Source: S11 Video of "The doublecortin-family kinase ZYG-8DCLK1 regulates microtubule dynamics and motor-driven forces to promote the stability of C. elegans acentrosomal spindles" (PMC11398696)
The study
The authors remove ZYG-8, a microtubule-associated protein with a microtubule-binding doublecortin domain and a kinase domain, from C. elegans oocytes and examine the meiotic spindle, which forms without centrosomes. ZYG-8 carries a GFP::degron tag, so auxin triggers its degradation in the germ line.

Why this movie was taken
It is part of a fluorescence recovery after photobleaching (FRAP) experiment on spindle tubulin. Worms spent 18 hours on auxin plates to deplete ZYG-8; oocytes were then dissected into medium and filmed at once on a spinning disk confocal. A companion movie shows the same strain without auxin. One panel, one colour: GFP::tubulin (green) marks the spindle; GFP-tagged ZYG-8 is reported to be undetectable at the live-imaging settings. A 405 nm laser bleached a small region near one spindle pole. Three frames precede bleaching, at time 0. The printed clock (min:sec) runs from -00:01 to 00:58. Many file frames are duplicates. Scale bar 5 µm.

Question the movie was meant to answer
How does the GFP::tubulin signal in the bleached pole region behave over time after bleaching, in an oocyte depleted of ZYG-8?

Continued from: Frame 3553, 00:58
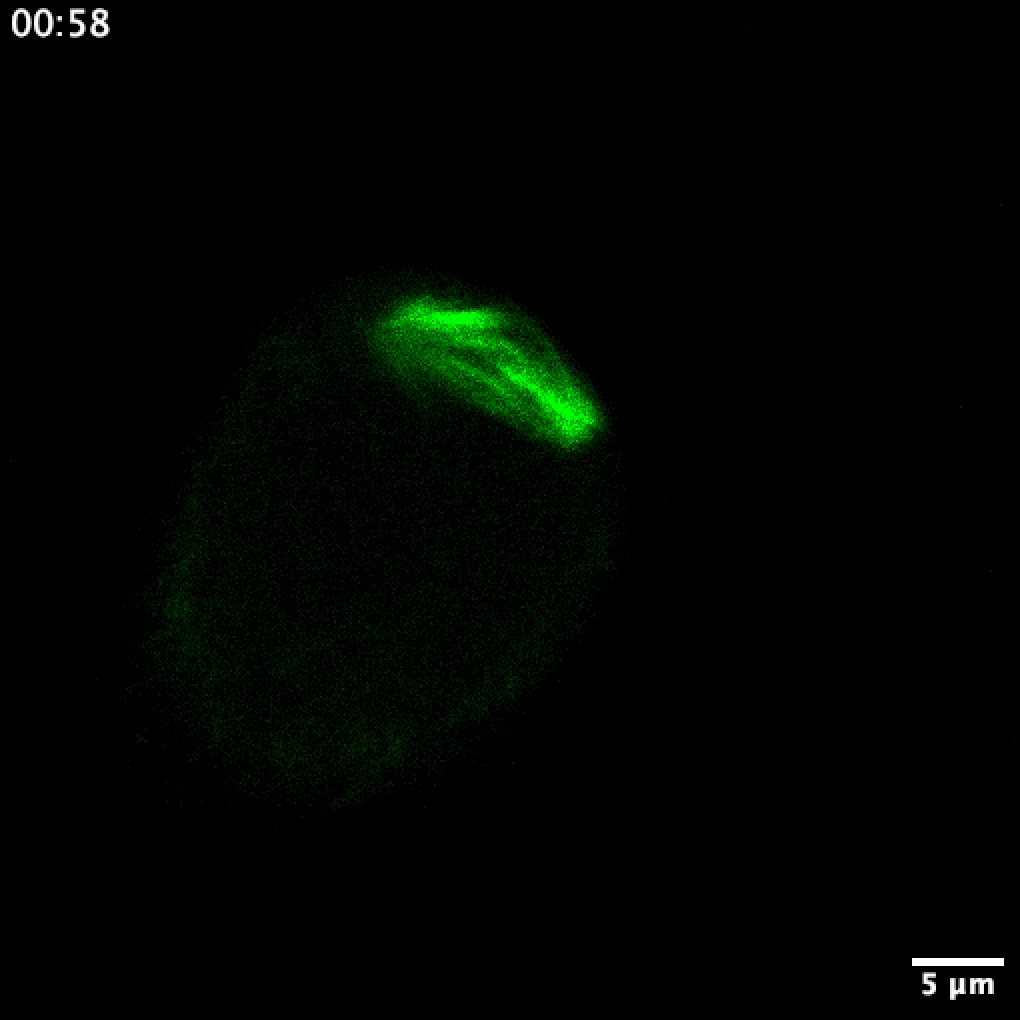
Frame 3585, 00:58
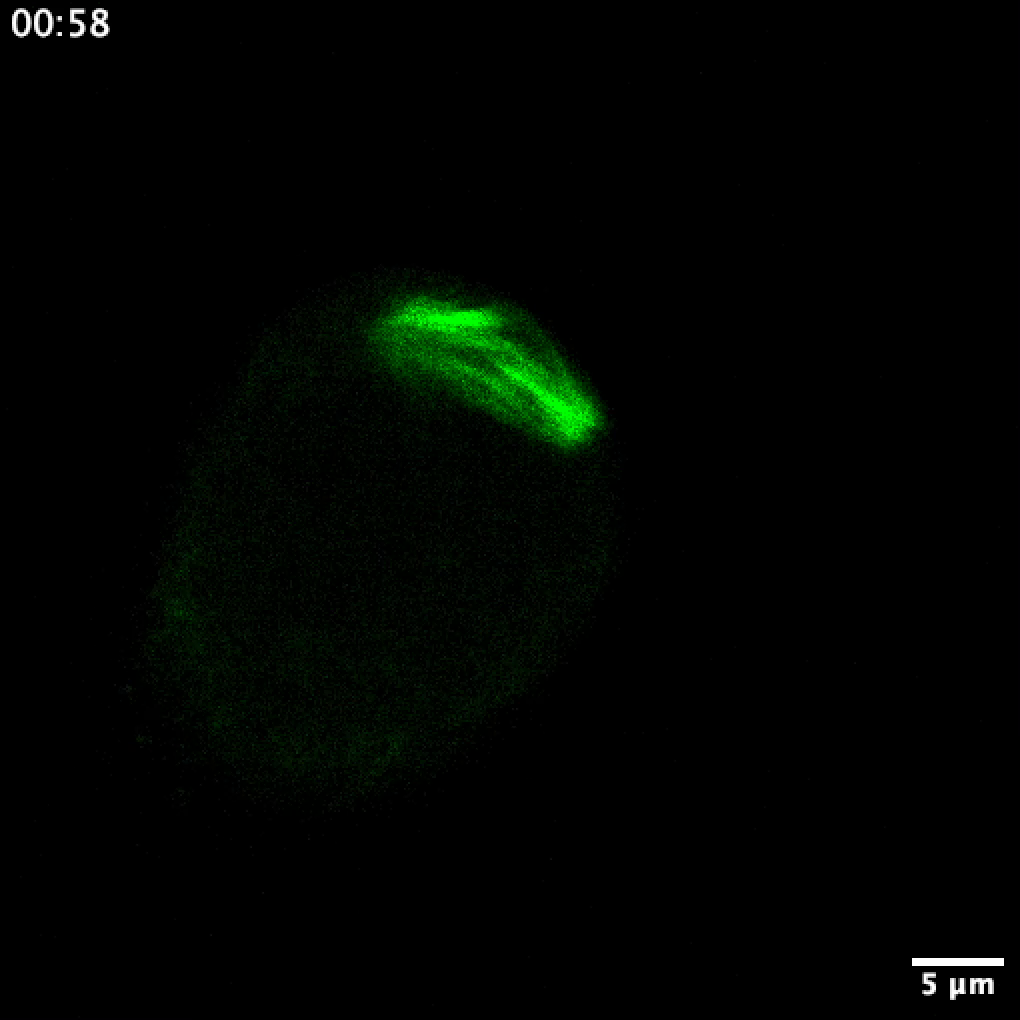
The spindle does not visibly change within this last clock second: both poles hold their places against the cortex, and the bleached pole stays broad and dimmer than its partner. The cortical cable's bright stretch keeps its length to within the flicker of single exposures, so neither tubulin exchange nor sliding adds measurable signal in so short a time.

The strand nearest the cytoplasm is again a wider, softer band, though the dark lane beside it persists. The narrowing I noted just before was therefore probably momentary flexing, focus or noise rather than lasting bundling.

The movie thus ends with recovery in the ZYG-8-depleted spindle still partial and uneven, greater along the cortical cable than across the pole. The surviving bundles show that the spindle keeps its framework while some of its tubulin turns over, but they do not reveal how much of the remaining deficit reflects stable microtubules and how much simply needs more time.

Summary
The oocyte builds its meiotic spindle without centrosomes: motors and crosslinkers gather microtubule bundles into two poles, while tubulin exchanges with the cytoplasm. Here ZYG-8 has been depleted. Before bleaching, GFP::tubulin filled a curved spindle about 12–13 µm long beneath the cortex. The laser then darkened one pole and much of its half, while faint bundles still spanned the gap, so the microtubules were probably not cut. Signal then returned from the midspindle toward the pole: streaks reached into the bleached half by 00:09, and the cortical bundle's bright stretch moved poleward from 00:09 to 00:23. The half as a whole made up half of its deficit relative to its partner by about 00:24 and levelled off after about 00:41. The outermost part of the pole stayed dim. Meanwhile bundles parted, closed and bent.

The bleached pole crept outward by about 1.5 µm, mostly before 00:40, while the opposite pole barely moved. It passed beyond its pre-bleach position, so returning signal cannot explain it; modest elongation is likely, though tilt or splaying could contribute.

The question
Without ZYG-8, GFP::tubulin returns to most of the bleached half within 58 seconds, to roughly 85% of what was lost relative to the opposite half, but unevenly. The cortical bundle recovers strongly, whereas the outermost 2.5 µm of the pole reaches only about 0.6 of the opposite tip, having been the brighter one before. The early recovery travels poleward: the dark mark shifted at roughly 0.1–0.15 µm per second, and the pattern fits poleward movement plus exchange much better than uniform exchange in place. That pace resembles the 8.5 µm per minute reported for spindles with normal ZYG-8 (PMC8225387). Exchange that is slower near the pole could partly mimic it. Turnover in such spindles has a half-time of about 4–15 seconds depending on the study (PMC8225387, PMC9757581). In the companion no-auxin movie, the bleached pole matches its partner by about 40 seconds. This suggests slower or less complete pole recovery here, but one oocyte of each kind, with shifting focus and display saturation in the bright bundles, cannot establish an effect of ZYG-8 loss.

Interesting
1. The spindle probably lengthens at one end, as the bleached pole spreads outward (00:00 to 00:41). Unrestrained outward sliding, anaphase or bleaching damage could cause this. Confidence is moderate. Test it with a chromosome marker, three-dimensional pole tracking, unbleached controls and loss of the kinesin-5 BMK-1; removing KLP-18 would be harder to read because it collapses spindles into monopoles (PMC10775986).

2. The spindle bends near its middle: by 00:49 the cortical cable lies at a clear angle to the unbleached half. Weak coupling between half-spindles or a changing oocyte shape could explain this; in other work, anaphase worm spindles lacking pairs of crosslinkers bend under myosin-dependent force (PMC10775986). I am confident of the bend, but not its cause. Membrane labelling and fast z-stacks, with and without auxin, would help.

3. The cortical cable's bright stretch travels poleward by about 2 µm between 00:09 and 00:29, both its ends moving the same way. This could be flux of unbleached microtubules, or a wave of exchange along a bundle that also packs together. Confidence in movement is moderate. Narrow photoactivated stripes on separate bundles, imaged in three dimensions with and without auxin, would distinguish movement from exchange and show whether ZYG-8 alters either.

